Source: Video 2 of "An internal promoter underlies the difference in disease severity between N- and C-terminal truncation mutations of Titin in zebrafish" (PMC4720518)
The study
The authors used CRISPR/Cas9 to make six zebrafish lines with truncating mutations at different positions in ttna, a zebrafish titin gene, and compared heart and skeletal muscle in homozygous embryos. Lines n1, n2 and n3 truncate the protein in the N-terminal part (Z-disc or proximal/mid I-band); c1, c2 and c3 truncate it in the C-terminal part (proximal, mid or distal A-band).

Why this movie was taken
It is the motility test, a readout of skeletal muscle function. Wild-type, ttna n/n and ttna c/c embryos were filmed at 72 h post-fertilisation; for motility assays embryos were tapped gently with a whisker. Greyscale images, no fluorescent marker. Genotype is printed top right: the first frame reads wt/wt and the last c3/c3, so clips appear to run one after another. The clock top left (unit not printed, probably seconds) reads 00.00000 in the first frame and 01.933 in the last; it probably restarts for each clip. Frame rate is not stated. Scale bar 1,000 µm.

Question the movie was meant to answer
How does each genotype respond to touch, and does movement differ between genotypes?

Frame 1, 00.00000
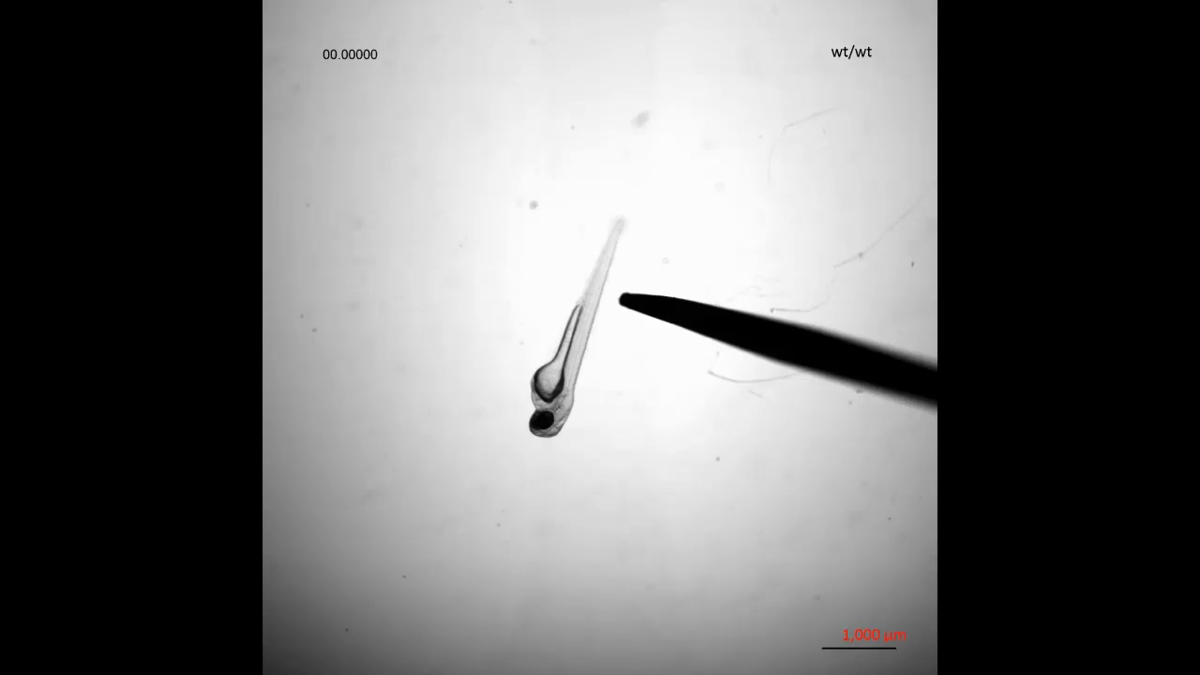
The system is a zebrafish embryo's touch-escape circuit and the trunk muscle that carries out its commands. In zebrafish generally, sensory neurons in the skin detect touch and excite hindbrain and spinal circuits. Motor neurons then contract the muscle along one flank, bending the body away, and alternating left-right contractions drive swimming. The force comes from sarcomeres in the segmented trunk muscle. Titin spans each half-sarcomere from Z-disc to M-line, helping to assemble and align the filaments and acting as a spring in the I-band. The test asks whether truncating Ttna weakens this output, and whether the position of the truncation matters. A poor response could also come from failed sensation or neural drive, so the muscle reading is indirect.

This wild-type embryo sets the reference and is at rest. Its trunk and tail are straight, with no bend that would show one flank contracting, although a single frame cannot exclude small movements. It measures about 3 mm, with a pigmented eye and a yolk tapering into its extension, so it has no obvious gross deformity. The probe tip lies beside the posterior trunk with a visible gap, so the touch has apparently not yet been delivered.

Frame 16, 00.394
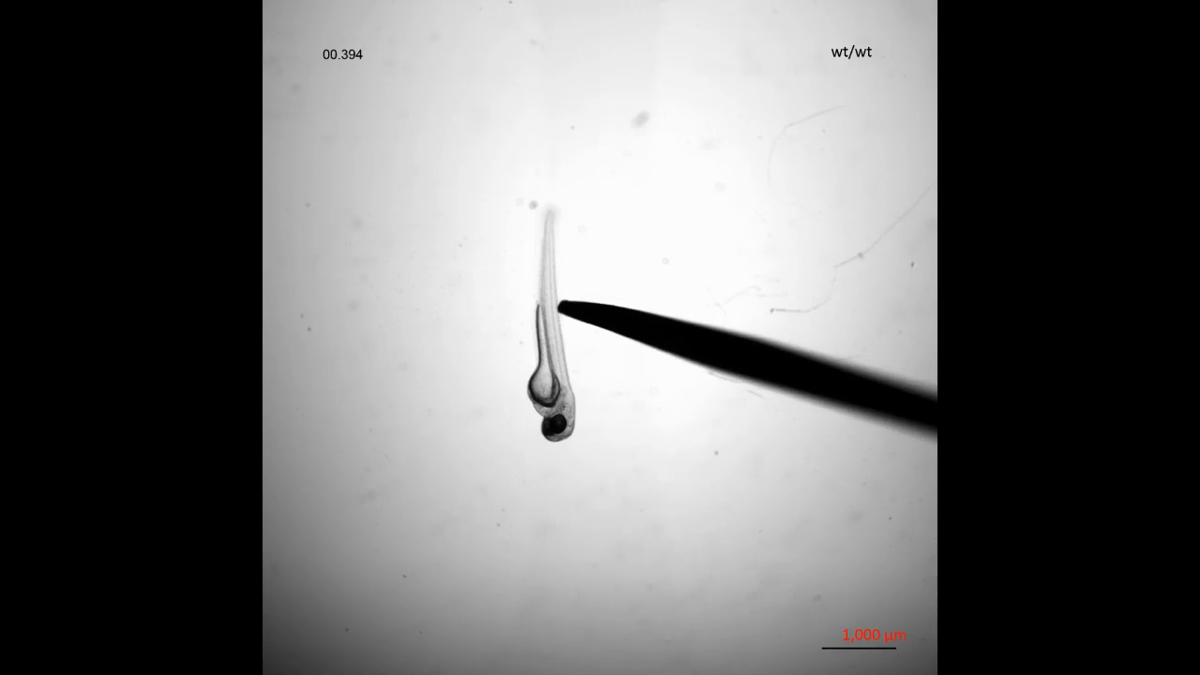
The touch has now reached the wild-type embryo, but its escape circuit has not yet produced a visible swimming response. The probe closes on the trunk near the end of the yolk extension by about 0.26, and by 0.394 the whole body has swung with it. The tail moves in the direction of the push, the head moves slightly the other way, and the trunk stays nearly straight. The embryo has also rolled, bringing the second eye partly into view. This fits a body pivoting passively under the probe better than one flank contracting, which should curve the trunk strongly, although a weak early contraction could be hidden in the swing.

Touch on the trunk at this age is probably sensed by Rohon-Beard neurons in the skin. In zebrafish larvae, strong stimuli can trigger a bend within tens of milliseconds, so this slow push may have been below threshold until now, or the response may be only just starting.

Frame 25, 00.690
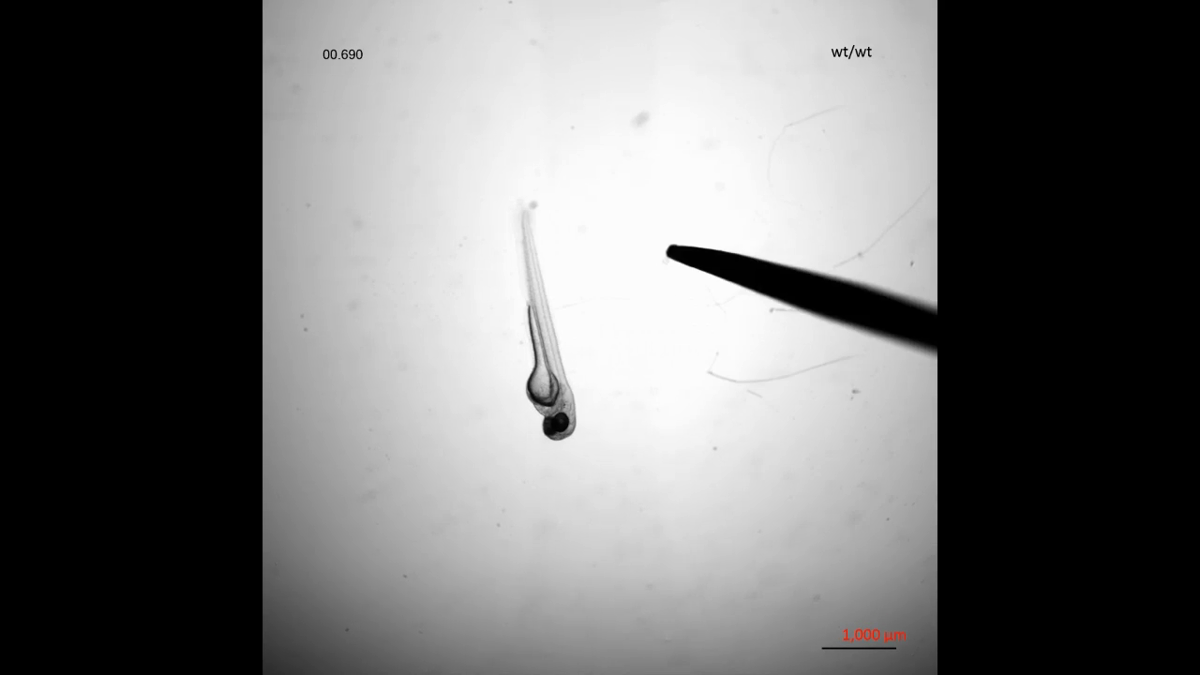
The wild-type embryo still has not launched an escape, even though the push continued and then ended. The tail swings further ahead of the probe until 0.552 while the head stays nearly in place. Once the probe has withdrawn, by 0.690, the straight body lies almost where the push left it. Movement that stops with the probe supports the passive pivot and weakens the idea that a response was just starting. If the clock is in seconds, the sampled frames are about 0.15 s apart, so a brief twitch could be missed, but sustained swimming should have carried the embryo away.

The likely block is upstream of muscle: a slow push probably did not excite the skin sensory neurons, or the escape circuit, strongly enough. In zebrafish generally, abrupt stimuli trigger escapes more reliably. If this embryo swims after a later tap, its quiet here will show that one missed response cannot by itself be blamed on weak sarcomeres in a mutant.

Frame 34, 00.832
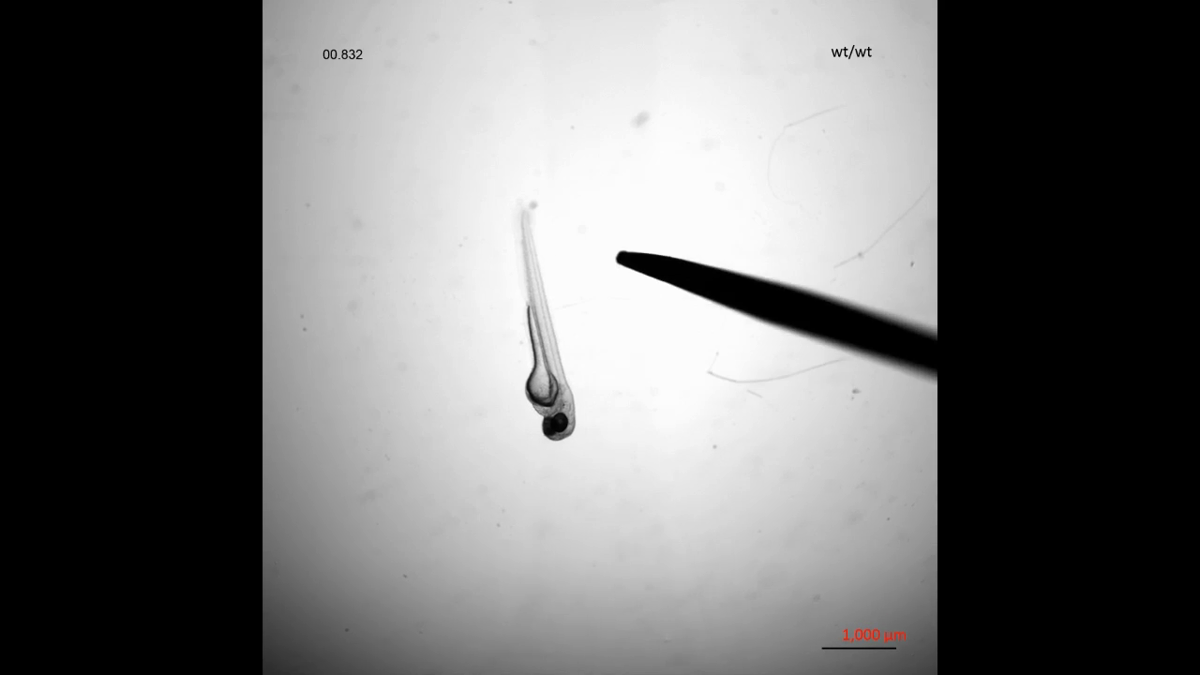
The wild-type embryo stays quiet as the probe comes back for what looks like a second touch. Its body keeps the same straight line, head and tail do not shift, and neither flank bends, so there is no sign of a delayed escape to the first push. That further supports reading the earlier swing as passive.

The probe tip is still roughly 1 mm from the tail, so the skin sensory neurons have probably not been touched again. The water it displaces could in principle stir lateral-line hair cells, and its shadow could reach the eyes, but neither cue has triggered visible movement so far. The trunk muscle is therefore still untested: its stillness reflects a lack of motor command as plausibly as anything about its sarcomeres. The coming contact gives the same animal a second trial, and a quicker tap should be more likely to fire the escape circuit.

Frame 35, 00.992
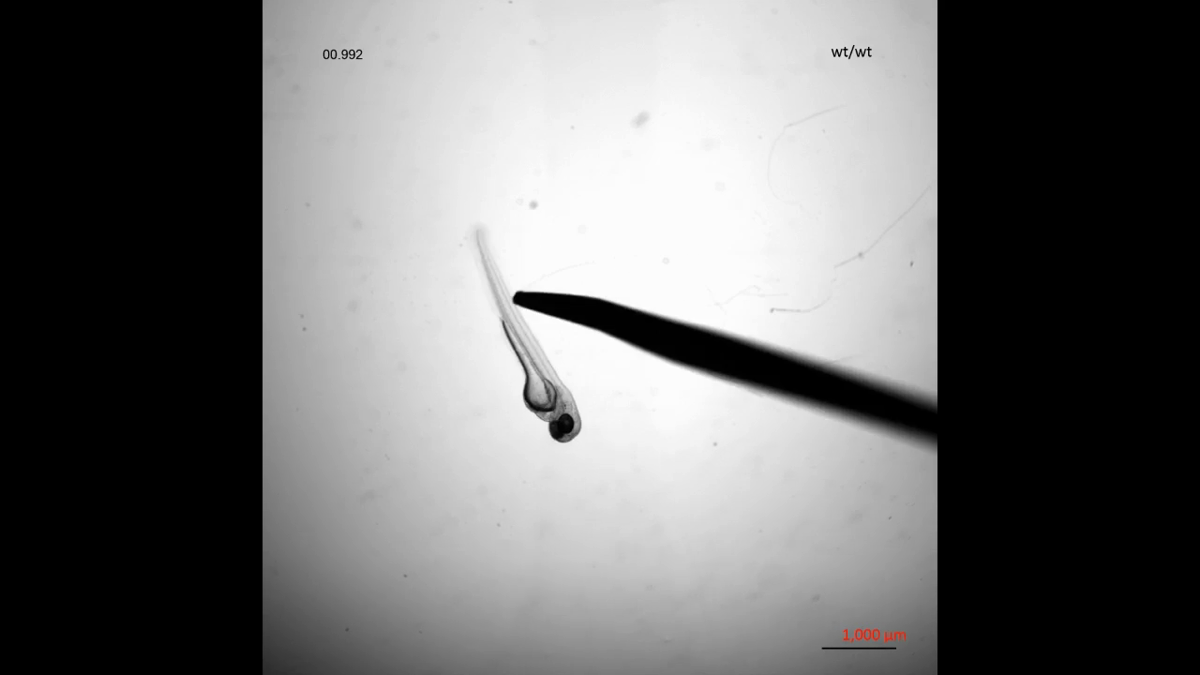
The second touch reaches the wild-type embryo, and its body again pivots with the probe without a recognisable escape. The tip now lies against the dorsal side of the trunk, just behind the end of the yolk extension. The tail has swung about 0.6 mm in the direction of the push, while the yolk stays nearly in place and the head shifts slightly the opposite way. The bulky head and yolk probably act as the pivot for the light tail.

An escape normally begins with one flank contracting strongly enough to bend the body into a C. Here the trunk keeps almost the same shallow curve it had before contact, so no such contraction is visible, though a weak or very brief one could be hidden in the swing. The skin sensory neurons have probably been deformed, but contact may be too recent or too gentle to have recruited the motor circuit. What the embryo does after this contact is the informative part; muscle strength remains untested.

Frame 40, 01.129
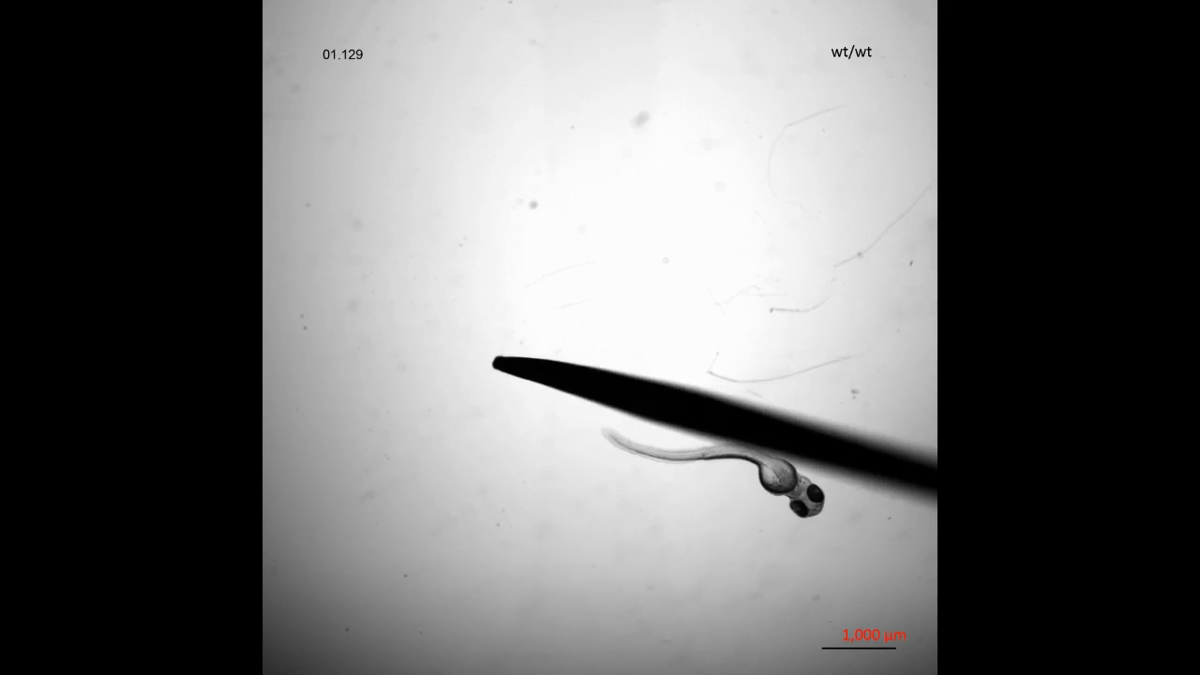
The wild-type embryo's escape circuit has fired, and its trunk muscle is now driving active swimming. In 0.137 clock units the head travels about 3.5 mm, more than a body length, and the heading changes by roughly 45°. The probe tip sweeps only about 0.9 mm over the same time, nearly at right angles to the embryo's path, so pushing cannot explain this. The trunk and tail now form an S, as expected when contraction on one flank near the yolk is followed by contraction on the opposite flank further back, a wave that pushes water backward. The opening C-bend, if there was one, fell between samples.

Skin sensory neurons probably crossed threshold during this second touch, whose onward sweep is a vigorous stimulus. The earlier quiet therefore reflected missing motor drive, not weak muscle. If the clock is in seconds, net speed is at least 25 mm/s, a minimum because the start is unseen. Intact sarcomeres, with full-length Ttna, can deliver this force repeatedly, setting the benchmark for the mutants.

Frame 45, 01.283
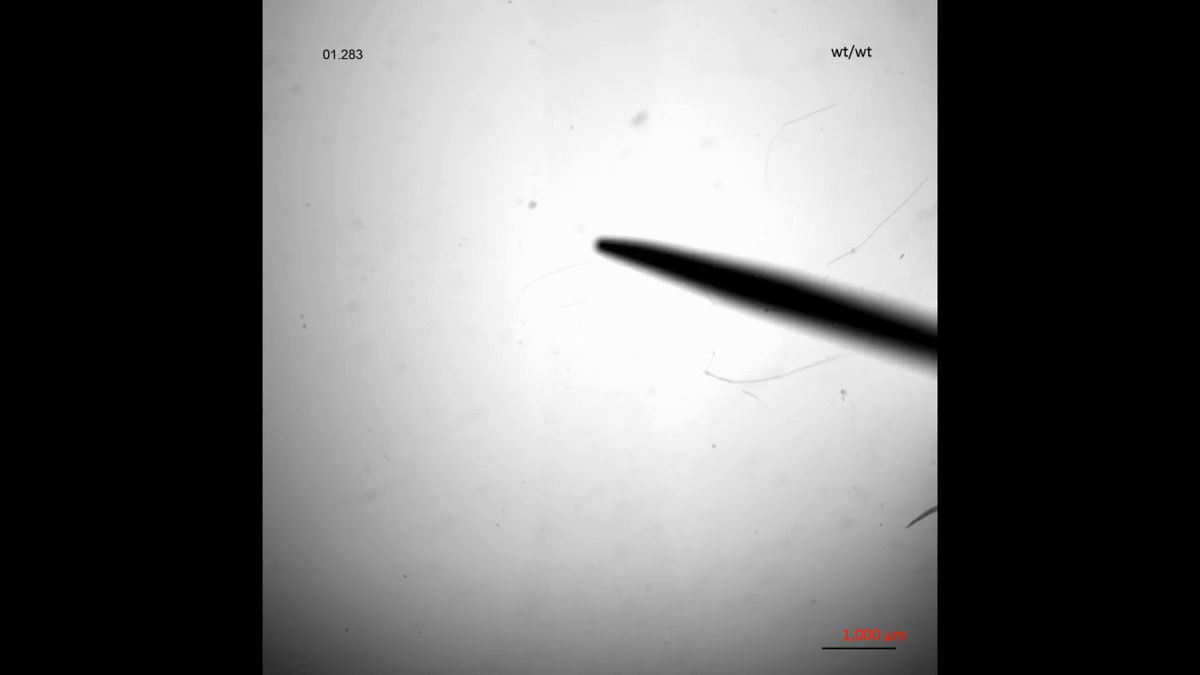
The wild-type embryo keeps swimming and has almost left the field, so its spinal circuit is sustaining the escape after the touch has ended. The tail tip travels about 4.3 mm in 0.154 clock units, roughly 28 mm/s if the clock is in seconds, which is close to the earlier minimum. Only the last half millimetre or so of the tail remains in view, angled across the path the tip has taken, which fits either a continuing tail beat or a turn.

The probe has withdrawn the other way, and nearby particles shift only about 0.1 mm, opposite to the embryo, so neither pushing nor current carried it. Water drag slows a larva this small quickly, so coasting alone probably could not cover more than a body length at this speed. Motor neurons on the two sides are probably still alternating, with each flank's sarcomeres contracting and relaxing repeatedly. The wild-type benchmark is therefore sustained swimming, not a single twitch.

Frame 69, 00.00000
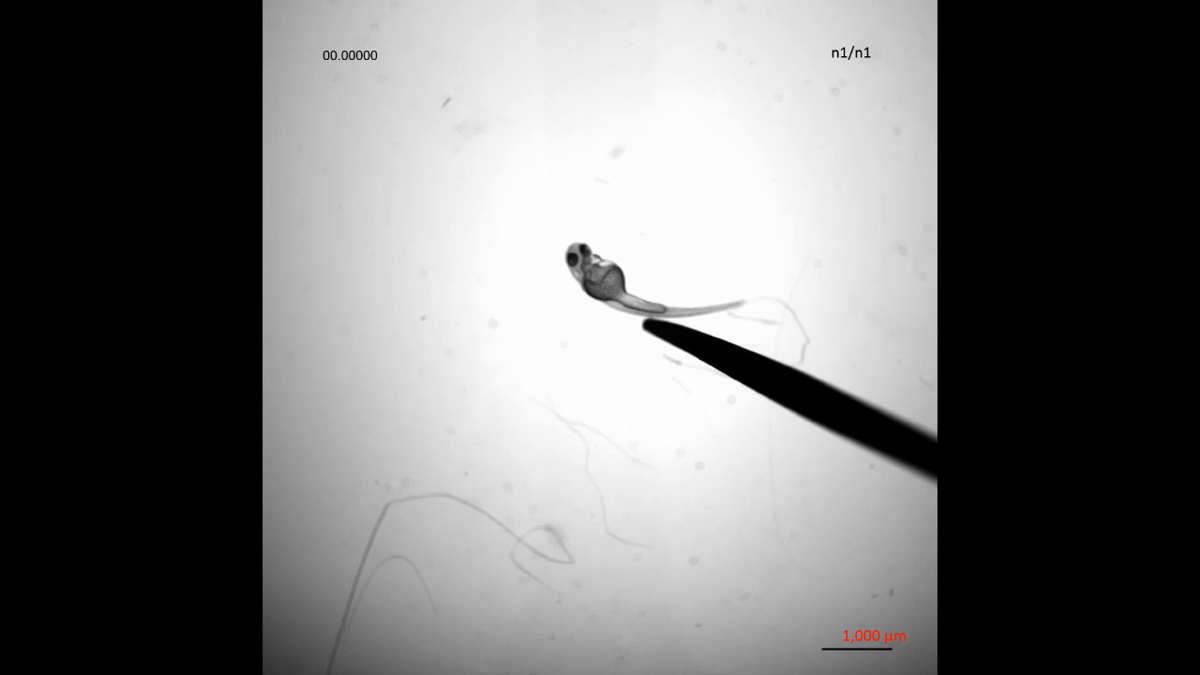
The wild-type embryo completes its escape, leaving the field by 1.439 and not returning by 1.898, so two touches were enough to elicit sustained swimming.

A new trial starts with an n1/n1 embryo, whose trunk muscle is untested at clock zero. The probe lies against, or very nearly against, the dorsal side of the trunk by the end of the yolk extension, so the touch may be beginning. The body bows gently toward the yolk side. Partial roll, with both eyes visible, and resting posture could explain this as well as contraction could. The segmented trunk and tail have formed to roughly wild-type length, so any defect is more likely in force production than in body-axis formation. A pale space between head and yolk might be an enlarged pericardium, but the view is oblique.

Because n1 truncates Ttna early, the simplest prediction is loss of most of the protein downstream and a weak escape. Vigorous swimming would argue that working titin persists, for example from another start site or from the paralogue ttnb.

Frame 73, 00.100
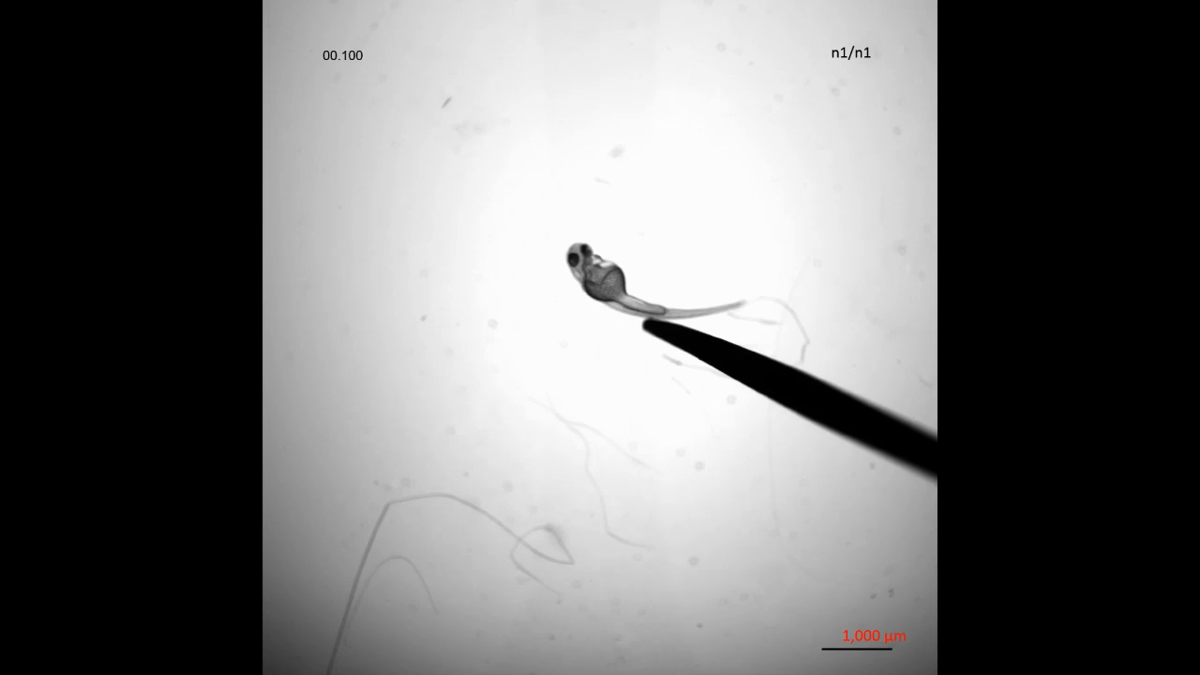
The n1/n1 embryo shows no escape over the first 0.100 clock units, so its trunk muscle remains untested. Its gentle bow toward the yolk side keeps the same shape, and head and tail hold their places to within about 20 µm. An escape bend driven by one flank would normally build and reverse within about this time (if the clock is in seconds), so the unchanged bow fits resting posture and a partly rolled body better than contraction.

The probe tip also stays almost fixed beside the trunk, although its shaft shifts slightly. The skin may be touched lightly or not at all, and a nearly stationary contact would give touch neurons little new deformation to signal. The wild-type embryo also stayed quiet through its first, more forceful push, so this brief stillness cannot yet be attributed to loss of Ttna. A clear push that displaces the trunk will be more informative.

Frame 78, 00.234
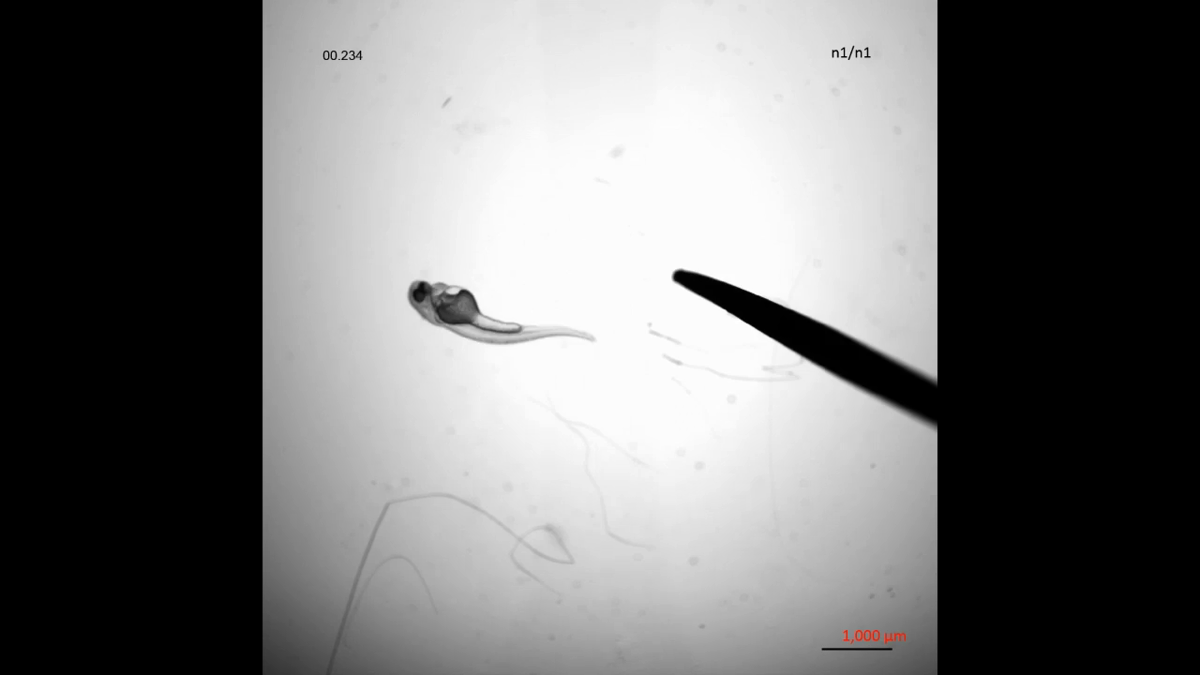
The n1/n1 embryo has responded to the touch, and its trunk muscle can clearly power swimming. Head and tail tip each move about 2.2–2.3 mm in 0.134 clock units, nearly a body length. The probe tip moves about 0.8 mm the other way, and distant particles stay put, so neither pushing nor bulk current explains the shift. The tail now curves opposite to its earlier bow, as expected from a travelling bend. The body ends almost parallel to its starting line, so any opening C-bend and its reversal fell between samples.

Net speed is at least 17 mm/s if the clock is in seconds, below the wild-type minimum of 25, but unseen start times make that comparison unreliable.

An early truncation has therefore not abolished force production, against the simplest prediction. Titin made downstream of the mutation, or ttnb, probably supports these sarcomeres. The pale space between head and yolk persists in a more lateral view, making an enlarged pericardium somewhat more plausible.

